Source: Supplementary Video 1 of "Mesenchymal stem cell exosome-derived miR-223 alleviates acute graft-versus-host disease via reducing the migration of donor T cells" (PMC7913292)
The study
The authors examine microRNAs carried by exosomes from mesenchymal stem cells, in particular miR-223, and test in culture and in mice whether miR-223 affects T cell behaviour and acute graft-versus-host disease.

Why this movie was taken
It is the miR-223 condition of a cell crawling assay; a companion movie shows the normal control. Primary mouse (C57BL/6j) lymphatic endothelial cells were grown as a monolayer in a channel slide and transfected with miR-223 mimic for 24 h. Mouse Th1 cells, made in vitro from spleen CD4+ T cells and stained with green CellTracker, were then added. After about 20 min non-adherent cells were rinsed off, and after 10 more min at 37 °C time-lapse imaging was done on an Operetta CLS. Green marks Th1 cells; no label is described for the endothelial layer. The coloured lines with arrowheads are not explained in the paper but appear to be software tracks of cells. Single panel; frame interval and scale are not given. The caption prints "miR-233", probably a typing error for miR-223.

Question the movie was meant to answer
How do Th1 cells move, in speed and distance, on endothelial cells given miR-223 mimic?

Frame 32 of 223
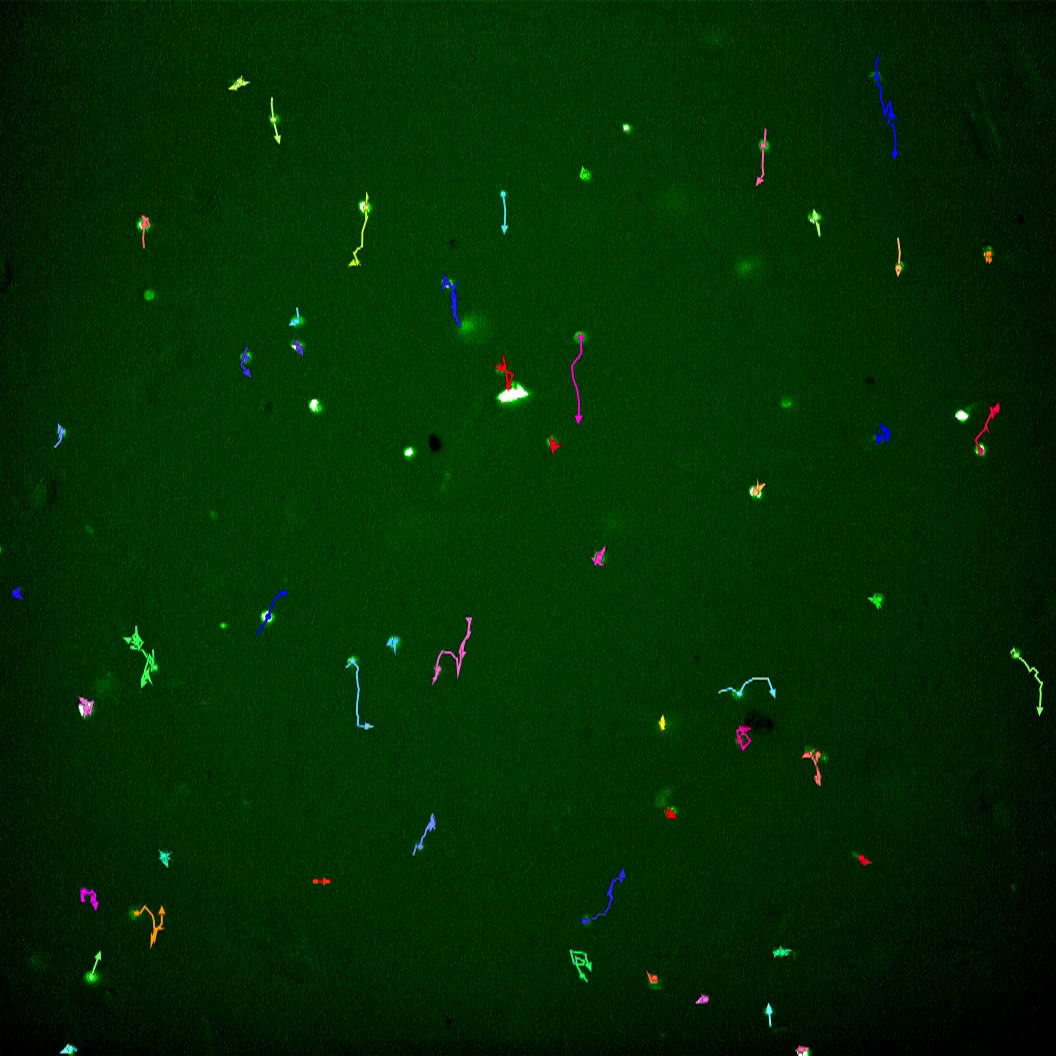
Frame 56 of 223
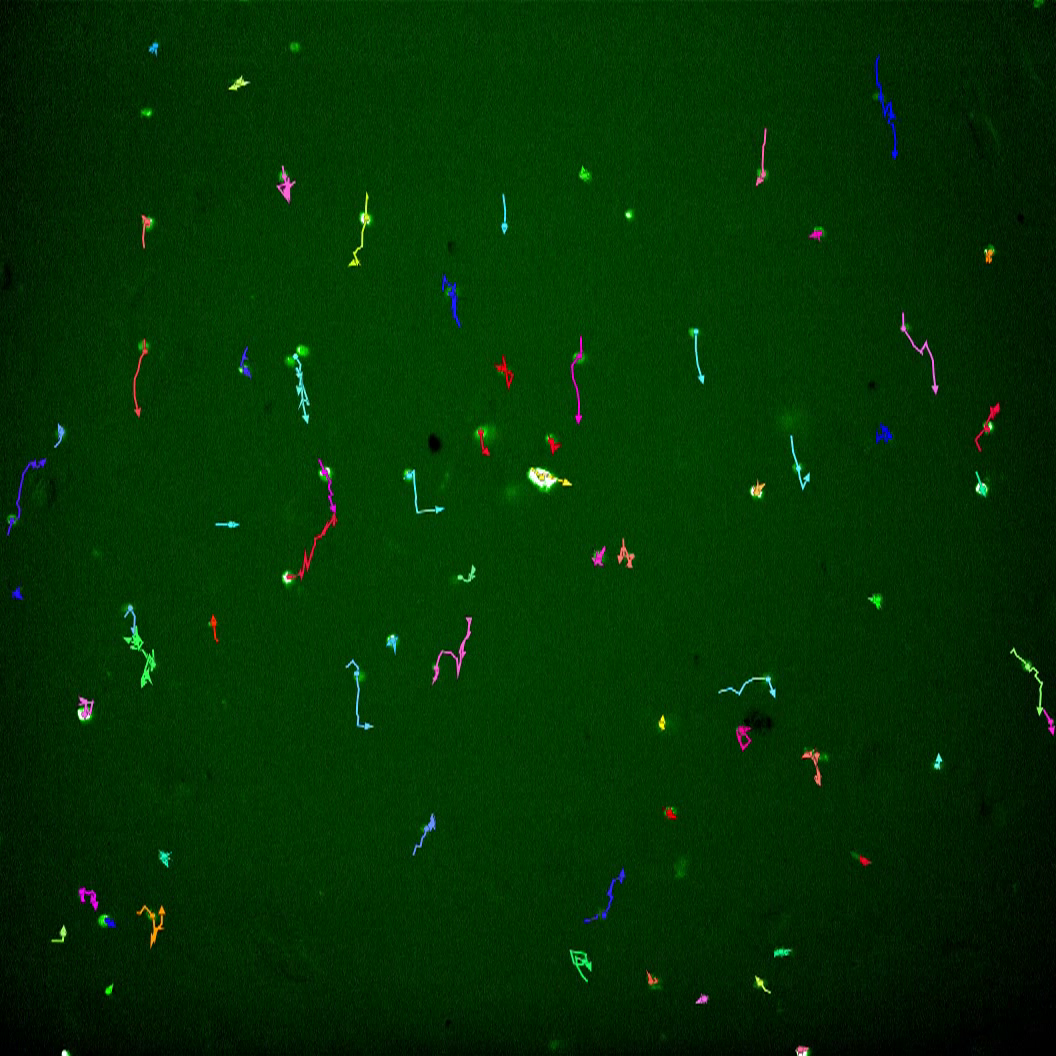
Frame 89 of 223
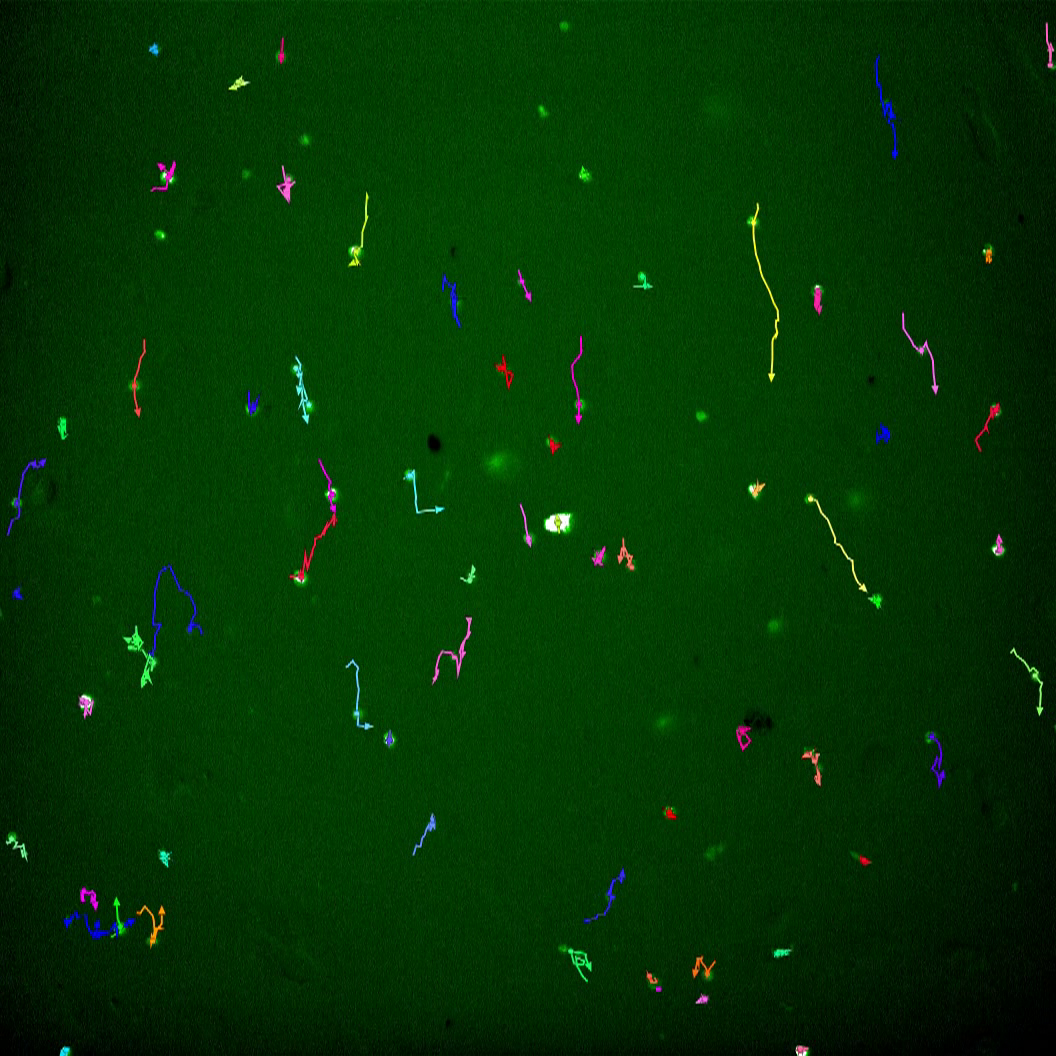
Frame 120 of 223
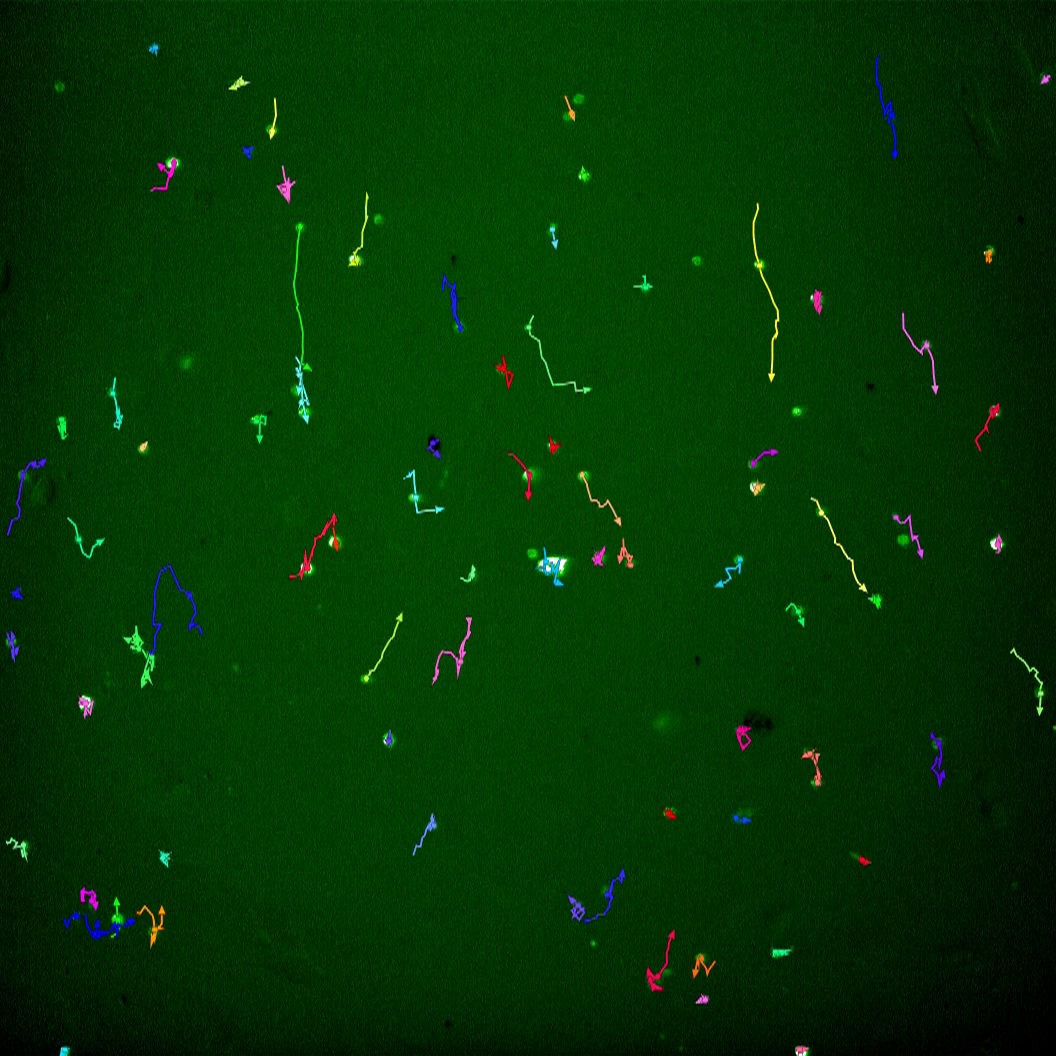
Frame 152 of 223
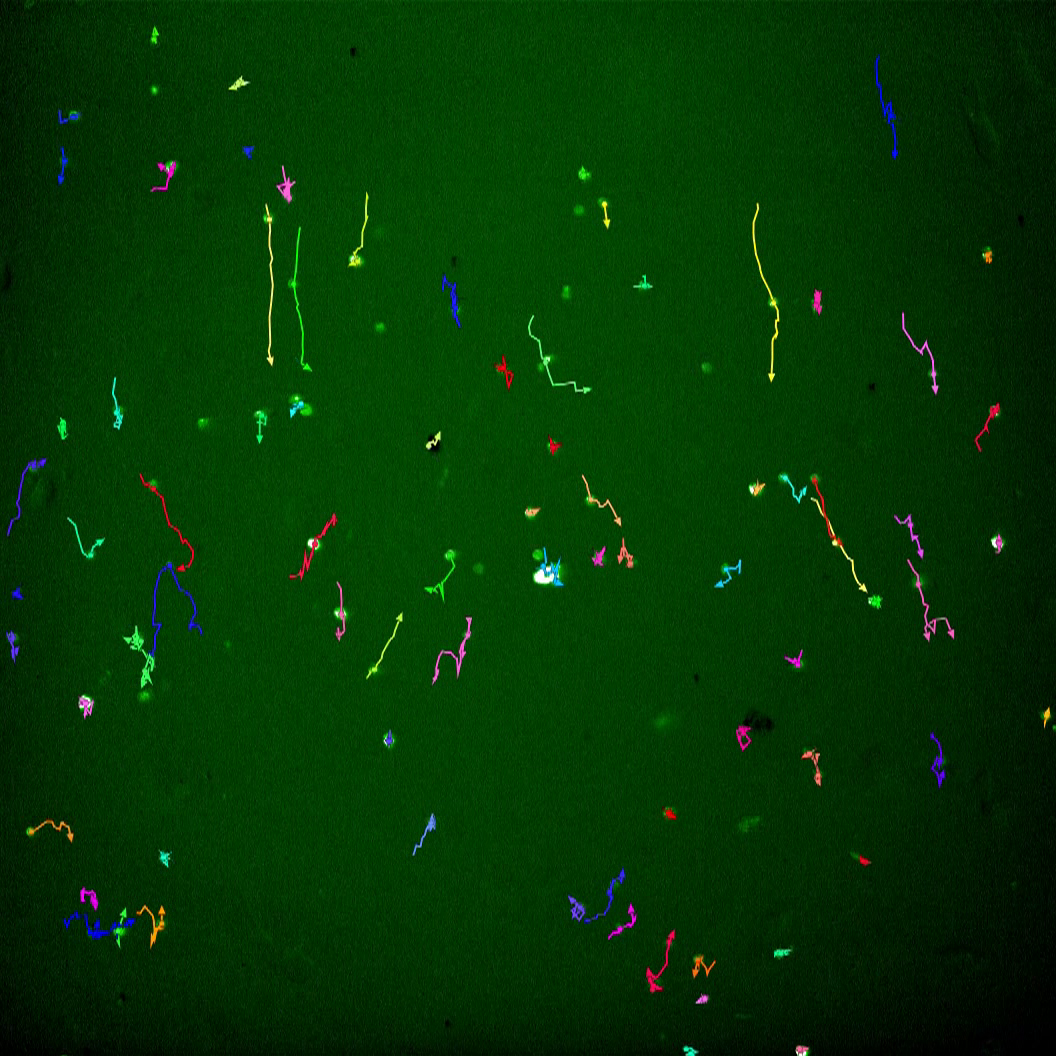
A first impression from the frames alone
One Th1 cell appears to hover out of focus over nearly one spot for many images before it lands. Seen: a body beside the clump drifts in shrinking steps (about frames 44-68). It then stays blurred and almost stationary through about frame 117, sharpens at 120-130, slides a little further and holds to about 166. It looked sharper around 44-50 than at 80-105, suggesting touch, lift and second landing. A free cell above the layer should move at least as fast as surface cells, yet others nearby keep drifting during the hover. Inference: it may be held by a long membrane tether, perched on a raised endothelial feature, or in a local dead zone. Tethers are known for leukocytes under flow, but none is resolved here. This adds a pre-capture state to the simple float-then-stick account in the notes. Identity before frame 44 is less certain.

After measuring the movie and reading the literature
Blurred floating body drifts slowly, then probably lands
One blurred green body, probably a T cell, slowed, went further out of focus and crept on at about the pace of surface cells before a sharp cell settled where it was heading; it did not hover on one spot, and why it moved slowly is untested.

The first reader saw a T cell hover, out of focus, over one spot before landing. One body (1 of 1) does show much of this, but it did not stand still. Height, flow and any tether could not be tested, and brightness could not prove that the cell which landed is the body that hovered.

The file has about 26 distinct images, so the hover spans 7. One linked track runs from image 29 to 166. The body slowed from 70 to 7 px per image, was sharpest at images 46-53 (sigma 5.1-5.2), blurred again to 7-8 at images 77-118, then a sharp cell (about 3) stopped near (530,511). Two overlay-free images, 86 and 94, confirm the blur. Static cells kept their focus and place. Light was steady to image 118.

During the hover it moved 7-13 px per image, 36 px net over images 77-118: 47th percentile of 19 movers. It is not perched, since a truly fixed blurred body at (662,722) behaves differently.

A second body, from (736,194), also went sharper-blurred-sharp while travelling. Most movers drift down the image in both movies (63 of 78; 60 of 67). The simplest reading is a loose body in weak, uneven residual flow that settled late (55%, inferred).

What does not fit: the target got blurrier while slowing, and it moved 7-10 px when the second body, equally blurred, moved 22-28; another blurred body moved 58 px while the target moved 12. But across all 7 other blurred tracks in this movie, 2 were fast and 5 slow. The slow ones are mostly the clump, things beside it, or a textured spread cell, so they neither match the target well nor allow the claim that slowness is rare. They also warn that width is not always height. The bright clump was 73-103 px away at images 70-86, so it is a weak cause.

Two overlapping bodies (25%) are kept alive by the off-centre core at 46-62 and 126. A held body stands at 15%: the travel of about 7 cell widths argues against one short fixed tether.

The control movie is uninformative. The paper's passages and Figs 3, 4 and S2 show nothing of this. The nearest opened work, PMC4928115, images neutrophil tethers under high shear. What remains is one slow, late-landing floater of low interest.

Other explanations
1. Two bodies or a doublet (blurred body plus a sharper cell), about 25%. For: an off-centre core at 46-62 and 126; the halo vanishes as the sharp cell appears; the software starts a new track at 142. Against: one smooth path, steady light to 118. Off-centre core could be lens aberration.

2. Held or retarded body (tether, strand), about 15%. For: slower than the 2 fast comparison bodies; slows after its closest apparent approach. Against: about 53 px travelled at images 70-126, roughly 7 in-focus cell widths (FWHM about 7.5 px), which one short fixed tether would not allow; no strand seen; no imposed shear described.

3. Local disturbance by the bright clump: part of the first explanation, weak for the hover. The clump was 41 px away at image 46 but 73-103 px away at images 70-86.

4. Fixed perch, below 3%: the one fixed blurred body tracked through all 26 images, (662,722), stays put; the target does not.

5. Global focus or stage artefact, below 2%.

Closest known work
PMC4928115 (opened, passages): nearest. Neutrophils rolling on P-selectin at 6-10 dyn/cm2 with load-bearing tethers 2-30 um long. Same: anchored leukocytes slowed relative to fluid. Differs: neutrophils, high imposed shear, at the wall, tethers seen.
PMC8230032 (opened, passages): review of neutrophil tethers, about 200 nm thin and up to about 20 um long. It also says cytonemes of similar size form without flow over minutes, so lack of flow alone does not exclude a strand; it is about neutrophils.
PMC6527389 (not opened, listing only): CD4 T cells crawling upstream on ICAM-1.
PMC7026440 (not opened, listing only): sedimenting spheres and red cells by holography.
Left as new: only the single unexplained slow episode; the idea of a held leukocyte is not new. Six searches were not needed; four relevant topics were searched in five queries.

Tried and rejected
Global focus or stage change: rejected. Global flow decay: does not fit sharp movers or the late fast body. Brightness as identity test after landing: failed through clipping and overlay; the same fit did prefer the right value for the comparison body. Matched-blur speed comparison over all linked tracks: mixed, 2 fast and 5 slow, most slow ones unsuitable. Clump as cause: too far during the hover. Control movie: uninformative. The linker finds bodies moving, fixed and blurred, but misses those under tracker lines.

